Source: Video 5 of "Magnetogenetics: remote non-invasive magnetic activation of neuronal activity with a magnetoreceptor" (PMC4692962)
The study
The authors express MAR, their name for a pigeon homologue of the iron-sulfur cluster assembly protein Isca1, in HEK-293 cells, cultured rat hippocampal neurons and C. elegans, apply external magnetic fields, and test whether the cells or animals respond.

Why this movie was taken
It belongs to the tests of switching the field on and off. Cultured rat hippocampal neurons co-expressing MAR and the calcium indicator GCaMP6s (brighter when calcium rises) were imaged with a 40X water immersion objective; in this set of tests the field came from home-made coils around the dish (at most about 1 mT at the centre). Single panel: a heat map of relative fluorescence change, ΔF/F0, from dark blue (about 0 or slightly below) to dark red (2). White scale bar, length not stated. Frame interval, playback speed and field on/off times are not known.

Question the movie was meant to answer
Does GCaMP6s fluorescence in these neurons change when the magnetic field is switched on or off, and if so, where and when?

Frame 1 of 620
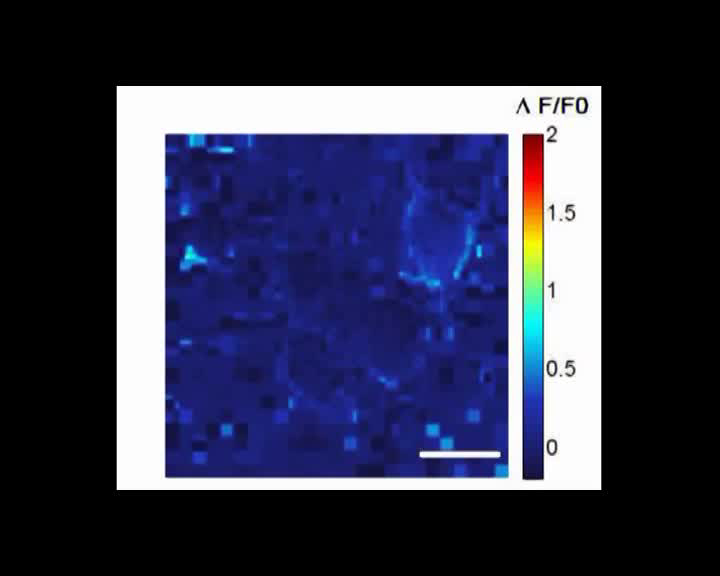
These are cultured rat hippocampal neurons, which at rest hold cytosolic calcium near 100 nM by pumping it out of the cell and into the ER. When a neuron depolarises, voltage-gated channels, NMDA receptors and sometimes internal stores let calcium in. GCaMP6s binds that calcium and brightens, rising over roughly a hundred milliseconds or more and decaying over about a second, so it reports spiking indirectly and blurs fast bursts. MAR is an Isca1 homologue, a protein that normally helps assemble iron-sulfur clusters; it is not a known ion channel. The experiment asks whether a field of about 1 mT or less makes neurons carrying it admit calcium. Such cultures also fire spontaneously, so timing against the field will matter.

For now the neurons appear to be at rest, with ΔF/F0 near zero across most of the field. One cell body shows as a faint oval, its interior barely above baseline, with a thin process probably leaving its lower end. Its rim reaches about 0.4 to 0.7, but a broken edge like this could come from slight movement or low baseline fluorescence as easily as from calcium beneath the membrane. A small patch far from this soma reads nearer 0.8 to 1, perhaps a neurite or debris. Fainter arcs below may outline another cell.

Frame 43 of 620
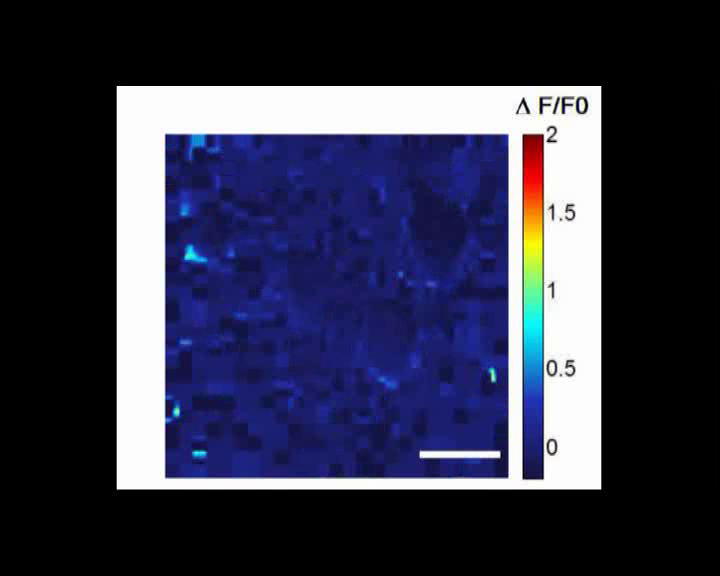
The upper neuron is settling to a lower calcium level rather than mounting a large response. Its cell body, slightly above baseline at the start, falls through zero by about frame 15 to roughly −0.1 by frame 22 and is a little lower by frame 43, while most of its brighter rim fades over the same frames. This may be the tail of an earlier calcium rise, with plasma-membrane pumps, Na⁺/Ca²⁺ exchange and ER uptake clearing calcium as GCaMP6s releases it. If so, my earlier "at rest" was too strong for this cell. Bleaching or a small focus shift could also lower the signal, though bleaching alone should dim the other cells too, and the fainter outline below barely changes.

One small interruption breaks the fall. Around frames 33–35 the lower rim rises by about 0.1 and the soma by about 0.04, and both sink again by frame 37, while the background stays flat. A few spontaneous spikes or a slight focus change could do this.

The bright patch far from this soma persists almost unchanged, so it is probably debris or a spot with low F0 rather than a firing neurite. No neuron shows a full calcium transient, and no field label has appeared.

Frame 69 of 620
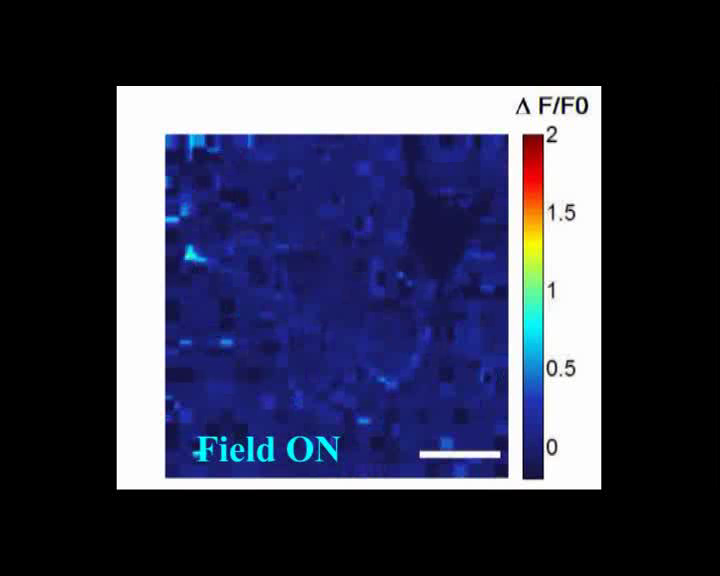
The neurons do not answer the field with a calcium rise over the first 17 or more frames after it comes on, by the "Field ON" label that appears between frames 47 and 52. No soma or neurite brightens in a sustained way, and the scattered bright specks flicker as much before the label as after it. A channel opened directly by the field should let calcium in within milliseconds and GCaMP6s should follow within a fraction of a second, but with an unknown frame interval, a slower route cannot be excluded.

The upper neuron keeps sinking below its baseline, and the drop now outlines its soma and a process running up from it. Dimming along the cell's own shape suggests its indicator signal is falling, through continued calcium clearance or bleaching of a brightly labelled cell, though drift remains possible. The decline began before the field, so it cannot simply be credited to it. The lower neuron stays near baseline.

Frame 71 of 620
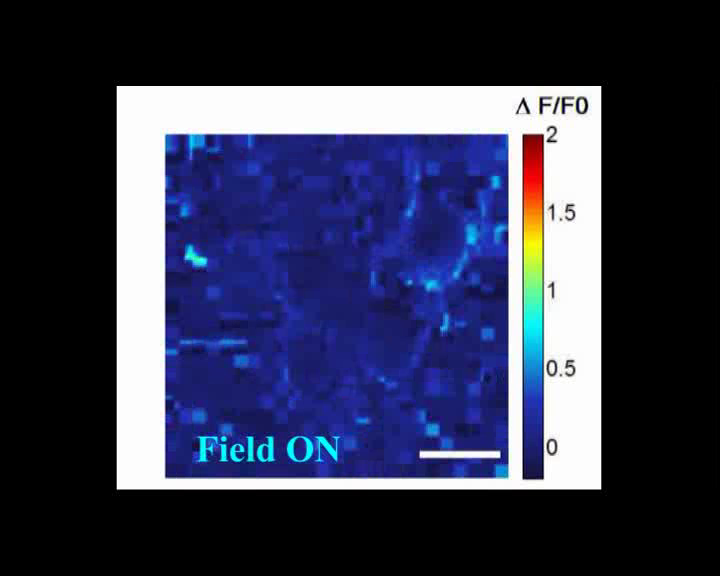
The upper neuron is probably beginning a calcium rise, the first candidate response since the field came on some 19 to 24 frames earlier. Within two frames its soma climbs from below baseline to about zero or slightly above, while its rim and the processes above and below reach roughly 0.4 to 0.7. Such an abrupt, cell-shaped rise fits depolarisation opening voltage-gated channels, with calcium entering at the membrane and filling thin neurites fastest. The centre appears to lag, perhaps because it holds the nucleus, where indicator or calcium may arrive later. However, the soma had been sitting at the lowest value the colour scale can show, so its true starting point, and therefore how far it has already climbed, cannot be read.

The rim also has low F0, which exaggerates small changes. Brightening on opposite sides argues against simple sideways drift, but a focus shift could still produce it. Bleaching alone no longer explains the earlier dimming, because it would not reverse this quickly.

The lower neuron stays near baseline, so this is one cell acting after a delay; spontaneous firing remains as plausible as a field effect.

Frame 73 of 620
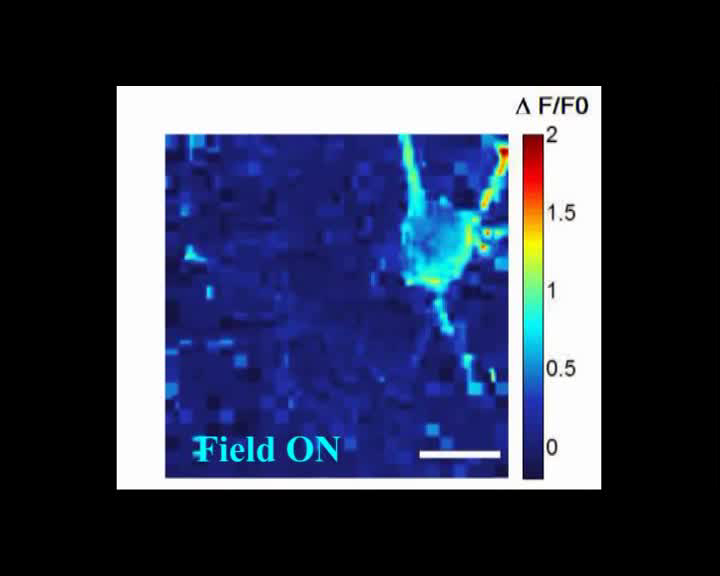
The upper neuron is now in a clear calcium transient, confirming the rise suspected at frame 71. Nearly all of it arrives within one frame: the soma interior jumps from near zero to about 0.5 to 0.7 by frame 72, the rim to roughly 0.8 to 1.2, and the signal then holds at frame 73. A rise this large, filling soma and processes together, makes a focus shift unlikely. It fits a burst of action potentials spreading through the cell and opening voltage-gated calcium channels almost everywhere at once; a wave released from internal stores would more likely be seen travelling.

The thin processes beside the soma reach about 1.3 to 2, probably because their high surface-to-volume ratio lets entering calcium raise concentration more, though low F0 may exaggerate this. The paler centre fits a lagging nucleus.

The lower neuron remains silent. The transient follows field onset by 20 to 25 frames, so a slow field effect or spontaneous or synaptically driven firing could each explain it.

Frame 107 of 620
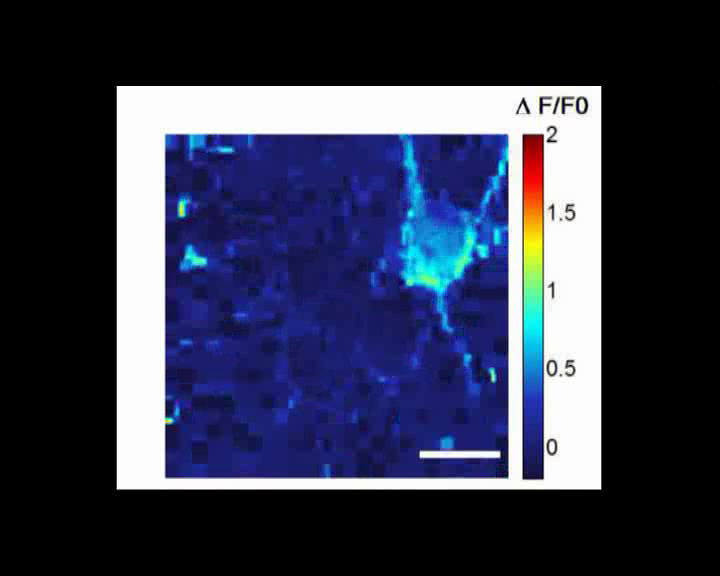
The upper neuron first adds calcium to its transient, then begins clearing it before the field label disappears. Its soma climbs from about 0.5–0.7 to 0.8–0.9 by frames 84–90, with the lower rim near 1.3–1.5, so calcium entry probably continued through repeated spiking or sustained depolarisation rather than ending with one burst.

Between frames 90 and 96, with "Field ON" still showing, the soma drops to roughly 0.6 and the processes beside it fall from about 1.5–2 to below 1. Firing probably stopped or slowed, letting pumps and Na⁺/Ca²⁺ exchange win. Thin neurites would clear fastest because they have more membrane per volume. The label is gone by frame 101, and the decline continues more slowly to about 0.4–0.6 in the soma by frame 107.

Switching the field off therefore cannot have started this decay. The lower neuron stays silent throughout, so a delayed field effect and a self-terminating spontaneous burst both remain possible.

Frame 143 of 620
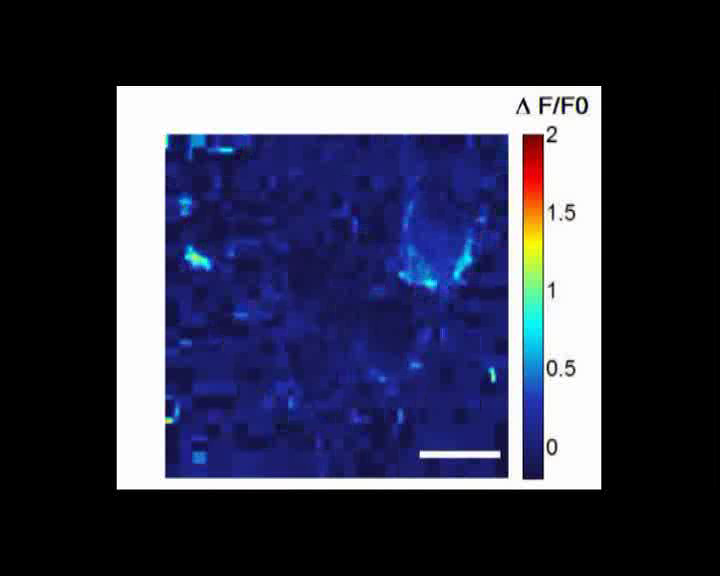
The upper neuron is returning toward its resting calcium level with no field label in view, as extrusion and ER uptake outpace calcium entry. Its soma falls in steps, from about 0.5 to 0.45 by frame 113, then after a short plateau to about 0.35 by frame 123, 0.25 by frame 133 and just under 0.2 by frame 143. The plateau at frames 113–121 could reflect a little residual firing or slow mitochondrial calcium release, but neither can be seen directly. The thin processes fade ahead of the cell body, with those below and to one side almost lost by frame 125, as expected where membrane area is large for the volume.

The lower rim stays near 0.6–0.8 in places while the interior is almost at baseline, so low F0 or a slight shift probably contributes there. This faint soma with a bright broken rim closely resembles the movie's opening, which supports the idea that it began on the tail of an earlier, pre-field transient. If so, this neuron can fire without the field. The lower neuron remains silent. Whether the field ended when its label vanished is not shown, so this decay cannot be assigned to field on or field off.

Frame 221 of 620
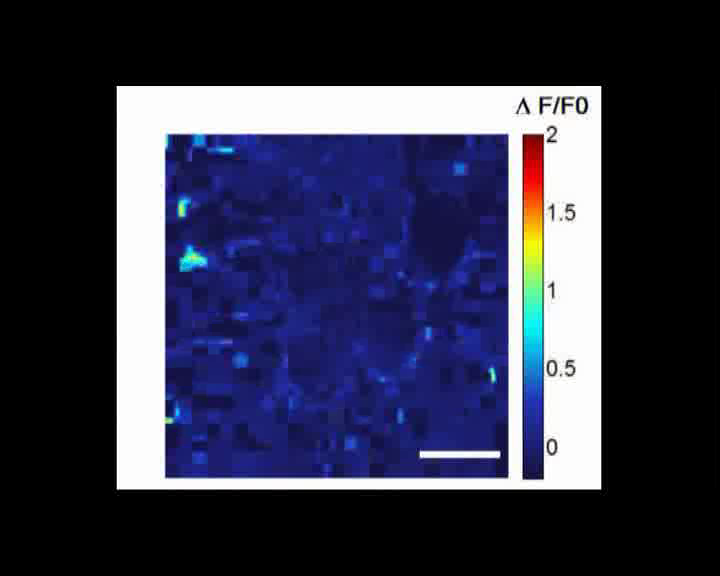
The upper neuron finishes clearing its calcium and then falls below its starting level, with no new entry and no field label in view. Its soma interior slips from 0.1–0.2 to about zero by frames 169–177, dips below by frame 182 and is evenly dark by frames 208–221, with the process above it darkening too. The evenness has a simple cause: the soma has reached the lowest value the scale can show, so its true calcium signal may lie lower still. This is the state it was in before the transient at frame 71. A resting cell should not undershoot so far, so F0 was probably measured while calcium was still raised, which fits an opening on the tail of an earlier, pre-field event. Some bleaching may add to the drop.

The lower rim fades last, from about 0.6–0.8 to 0.2–0.4. Because it follows the soma down, more of that signal was probably real calcium than I suggested at frame 143.

The lower neuron stays silent. The upper cell now offers a quiet baseline for judging the next event.

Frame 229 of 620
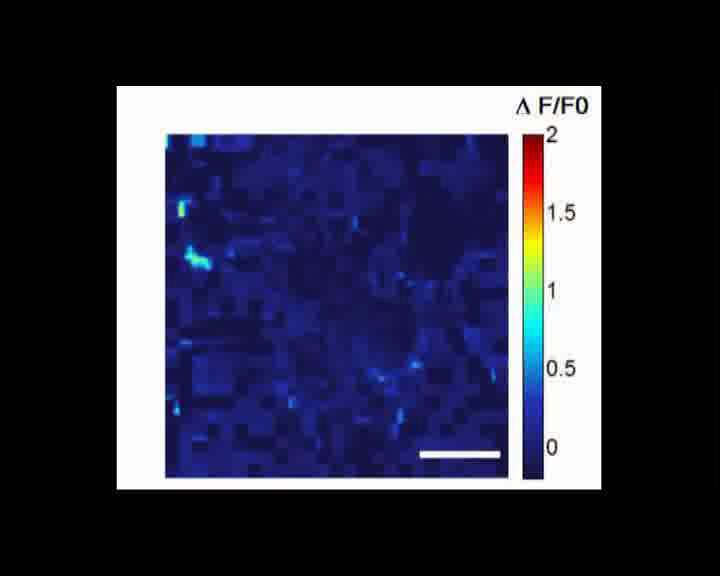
Neither neuron changes its calcium noticeably over this interval. The upper cell stays below its starting level, as expected once extrusion and ER uptake have cleared the transient and little new calcium is entering. Its dark soma loses its sharp edge and the process above it is harder to trace by frame 228, but the background is redrawn in blocks at the same time, so this is probably video compression rather than a calcium change. The lower neuron also stays silent, with only its faint, broken lower edge still above baseline.

The patch far from the upper soma flares briefly at one spot at about frame 224 and falls back by 228. With no neurite or soma joining in, that is flicker rather than firing.

No field label is showing, though this does not tell us whether the field is on. The quiet stretch extends the cell's baseline, but it does not rule out spontaneous firing, because such events can be widely spaced.

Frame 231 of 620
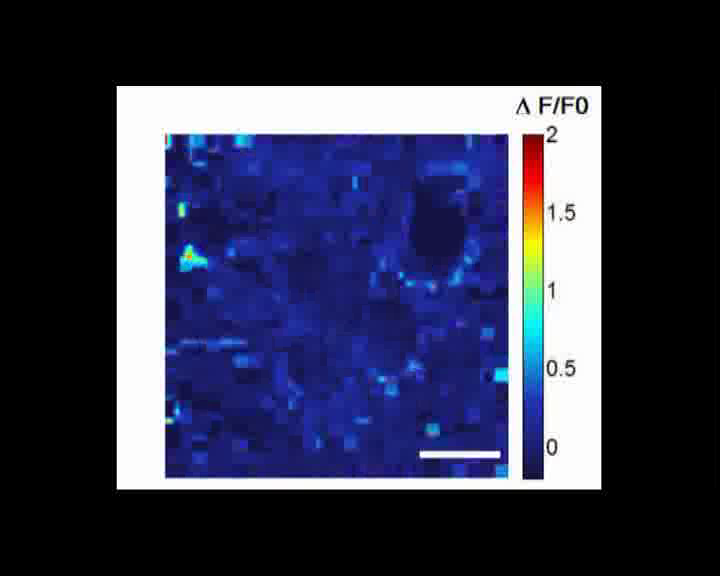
The upper neuron shows no convincing calcium entry yet. Its soma interior stays evenly below baseline, whereas at frame 71 the interior climbed together with the rim and processes. The broken lower rim now reads about 0.4–0.7, and a short segment above the soma about 0.3–0.4. Calcium beginning to enter beneath the membrane could look like this, since a thin shell of cytoplasm fills before the cell's centre. However, specks sharpen or appear across the whole field in the same two frames, including far from any cell, so a refresh of the compressed video is the likelier cause. The soma's sharp edge has also returned, which supports my reading at frame 229 that its blurring was not physiological.

The lower neuron stays near baseline, with only a few small spots at its lower edge. No field label is showing, so nothing here can be credited to switching. A true transient should next lift the upper soma itself.

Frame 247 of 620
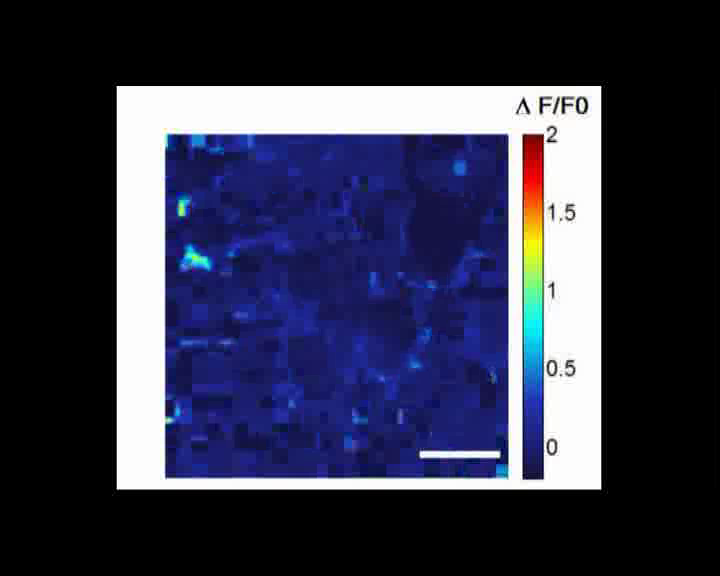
The upper neuron admits no detectable calcium here and stays in its low state. Its soma never lifts, and the rim falls from about 0.4–0.7 at frame 231 to roughly 0.2–0.4 by frames 244–247, so the brightening I flagged last time was not the start of a transient. The below-baseline area spreads again to the soma's lower and outer edges and the process running up from it, but this only brings back its extent just before the brightening at frame 231. The soma itself already sits at the lowest value the scale can show, so any further fall in calcium inside it would be invisible.

The shape matches the one that dimmed before the transient at frame 71. Extrusion and ER uptake probably finished their work some time ago, and the high F0 proposed earlier would make ordinary rest look negative.

The lower neuron stays near baseline, with only small flickering spots at its edge. No field label shows, so the upper cell is simply quiet between events, in a field whose state is not shown.

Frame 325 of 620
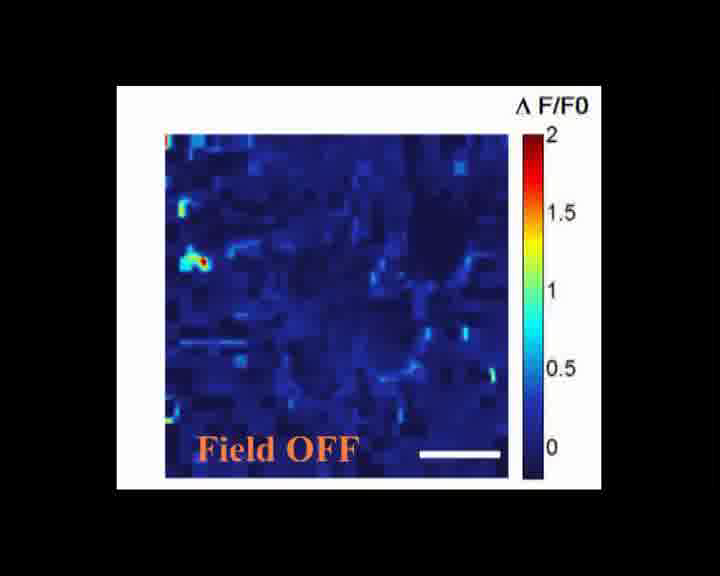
The upper neuron stays at low calcium as the field is announced off: its soma remains at the bottom of the scale through frame 312 and at frame 325, when "Field OFF" has just appeared. "Field ON" therefore probably marked the moment of switching, and the field likely stayed on until about now, with the earlier decay and long quiet happening during the field. If so, a steady field did not hold calcium up: the cell fired one delayed, prolonged burst, then cleared its calcium. A response that inactivates could do this, as could a spontaneous burst.

The quiet is broken once. Near frame 275 the neuron's rim brightens by about 0.2 along its lower edge and one side, with a faint lift of the upper process, and drops most of the way back by frame 277. The background does not change, so a few spikes or a local calcium entry are possible, though one such short image could also be a focus flicker. The soma, clipped at the scale floor, would hide a small rise.

The lower neuron's edge flickers only with the background. The distant patch shows a spot near 2 from about frame 289, on and off, with no neurite joining in. No response to switching off is visible yet.

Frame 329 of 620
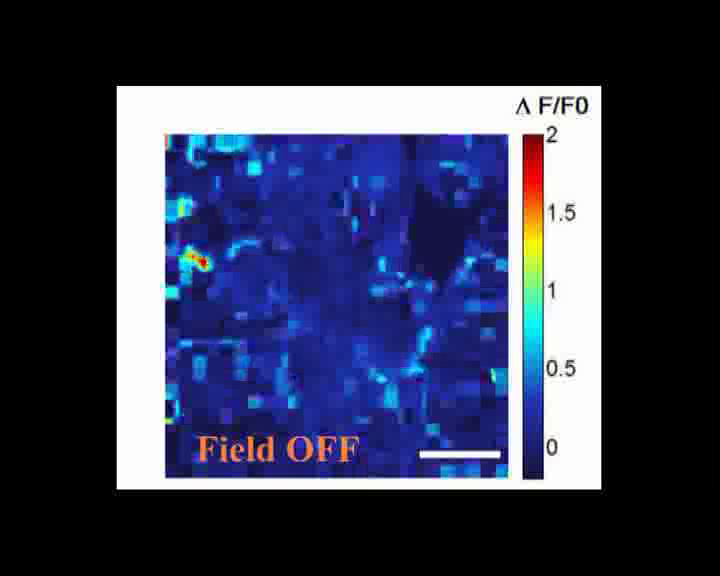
Neither neuron has taken up calcium in a way that can be trusted, although this is the first abrupt change since the "Field OFF" label appeared. Between frames 327 and 328 the lower neuron's rim rises from about 0.4–0.5 to 0.6–0.8, and the edge of the upper cell brightens slightly. Both soma interiors stay near or below baseline, whereas in the transient at frames 71–73 the soma filled along with its processes.

Calcium entering thin neurites or just beneath the membrane, from synaptic input too weak to make the soma fire, could spare the cell body. However, specks and blocks far from either cell brighten in the same frame, and the pattern barely changes at 329, so a refresh of the compressed video, as at frame 231, or a slight focus shift is likelier. A real response to switch-off should next raise a soma and spread along its processes.

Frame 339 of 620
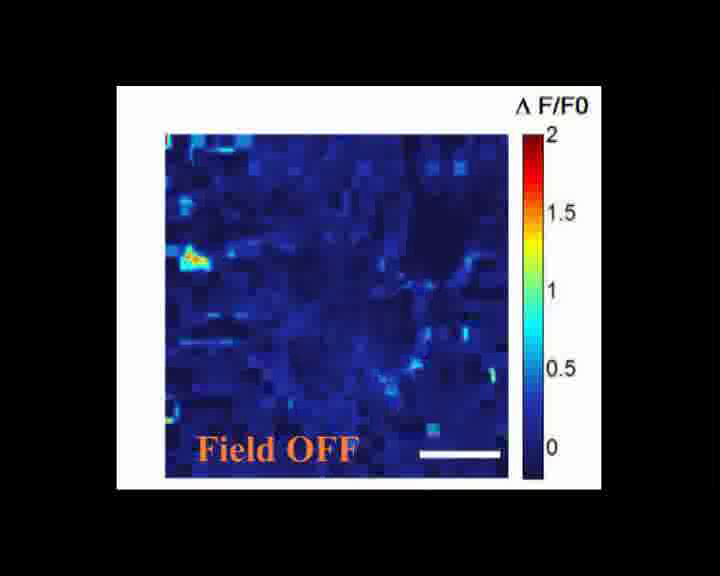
Both neurons stay at low calcium while the "Field OFF" label is still showing, so the brightening at frame 328 was not the start of a response. The upper soma remains evenly below baseline throughout. Its rim drops back from about 0.5–0.6 to 0.3–0.4 by frame 336, and the lower neuron's edge fades from 0.6–0.8 to about 0.4–0.5, with its interior still near zero.

Local calcium entering beneath the membrane or in fine neurites could also be cleared over a few frames. However, most specks far from either cell dim along with the rims, many already by frame 331. Such a shared rise and fall points to noise or video compression rather than synaptic input.

The distant patch falls slightly from its peak near 2, without any neurite or soma joining in. At least 10 to 15 frames after the label appeared, neither cell has answered switch-off. Switch-on was followed by a transient only after 20 to 25 frames, so a similarly delayed response is still possible.

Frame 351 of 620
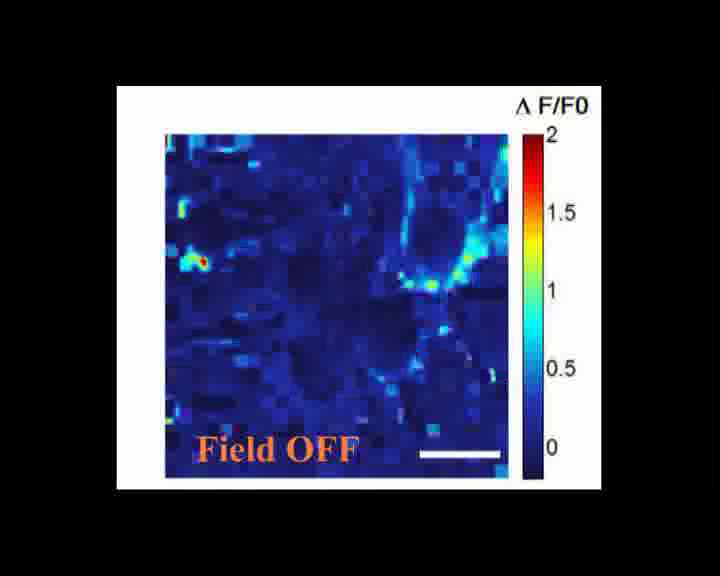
The upper neuron is very probably starting a second large calcium transient, its first since the one at frame 71. Its soma stays below baseline through frame 349, with only a slight brightening of the rim. By frame 351 the rim reaches about 0.7–1.1, the processes on both sides about 0.4–0.8, and the soma interior climbs to roughly zero, darkest at its centre. Most cell-free areas change little, so this is not another video refresh. The sequence repeats frame 71 and fits firing that opens voltage-gated calcium channels. Thin neurites probably fill first; in cultured hippocampal neurons depolarisation raises dendritic calcium faster than somatic calcium (PMC9795003). The centre's apparent lag is less certain, because it started at the lowest value the scale shows.

The rise comes roughly 26 frames after "Field OFF" appeared, close to the 22–24 frames after "Field ON". A channel held open by a steady field should not admit calcium on removal. A slow response to field change could, but current induced by switching would act almost at once. Spontaneous firing in this one cell remains possible, and the lower neuron stays silent.

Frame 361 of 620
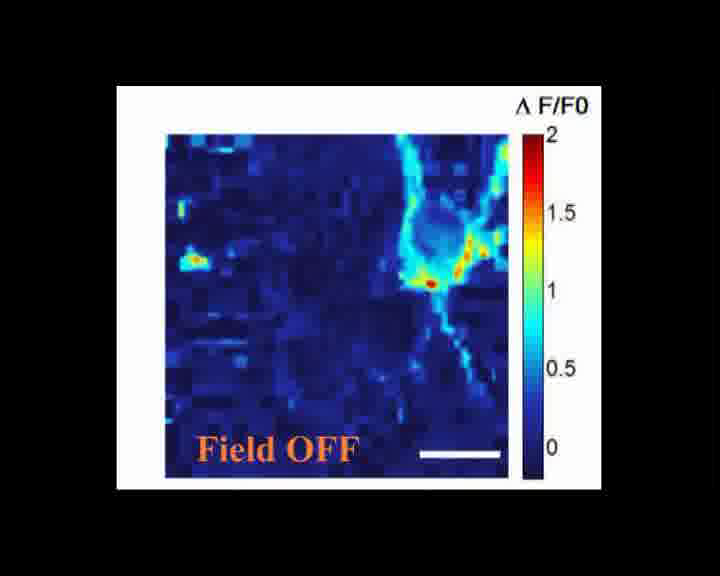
The upper neuron is now in a second full calcium transient, confirming the rise suspected at frame 351. Calcium builds in steps. Little changes by frame 353, then by 356 the rim reaches about 1.2–1.5, and by 361 it peaks near 2 at its lower edge. The processes above and below fill to roughly 0.5–0.9, including a thin one running past the silent lower neuron. The steps could be successive bursts of spikes, each adding calcium faster than pumps remove it, but repeated images in the movie could also produce them.

The soma interior lags, at about 0.1–0.2 at frame 356 and 0.3–0.6 at 361. A rounded, dimmer region persists inside a brighter shell, as expected if calcium enters across the plasma membrane and the nucleus, which probably holds less indicator, fills late.

This soma rises more gradually than at frames 71–73. Two transients, each after a field change, make a link more plausible, but one cell and two events cannot exclude slow spontaneous bursting.

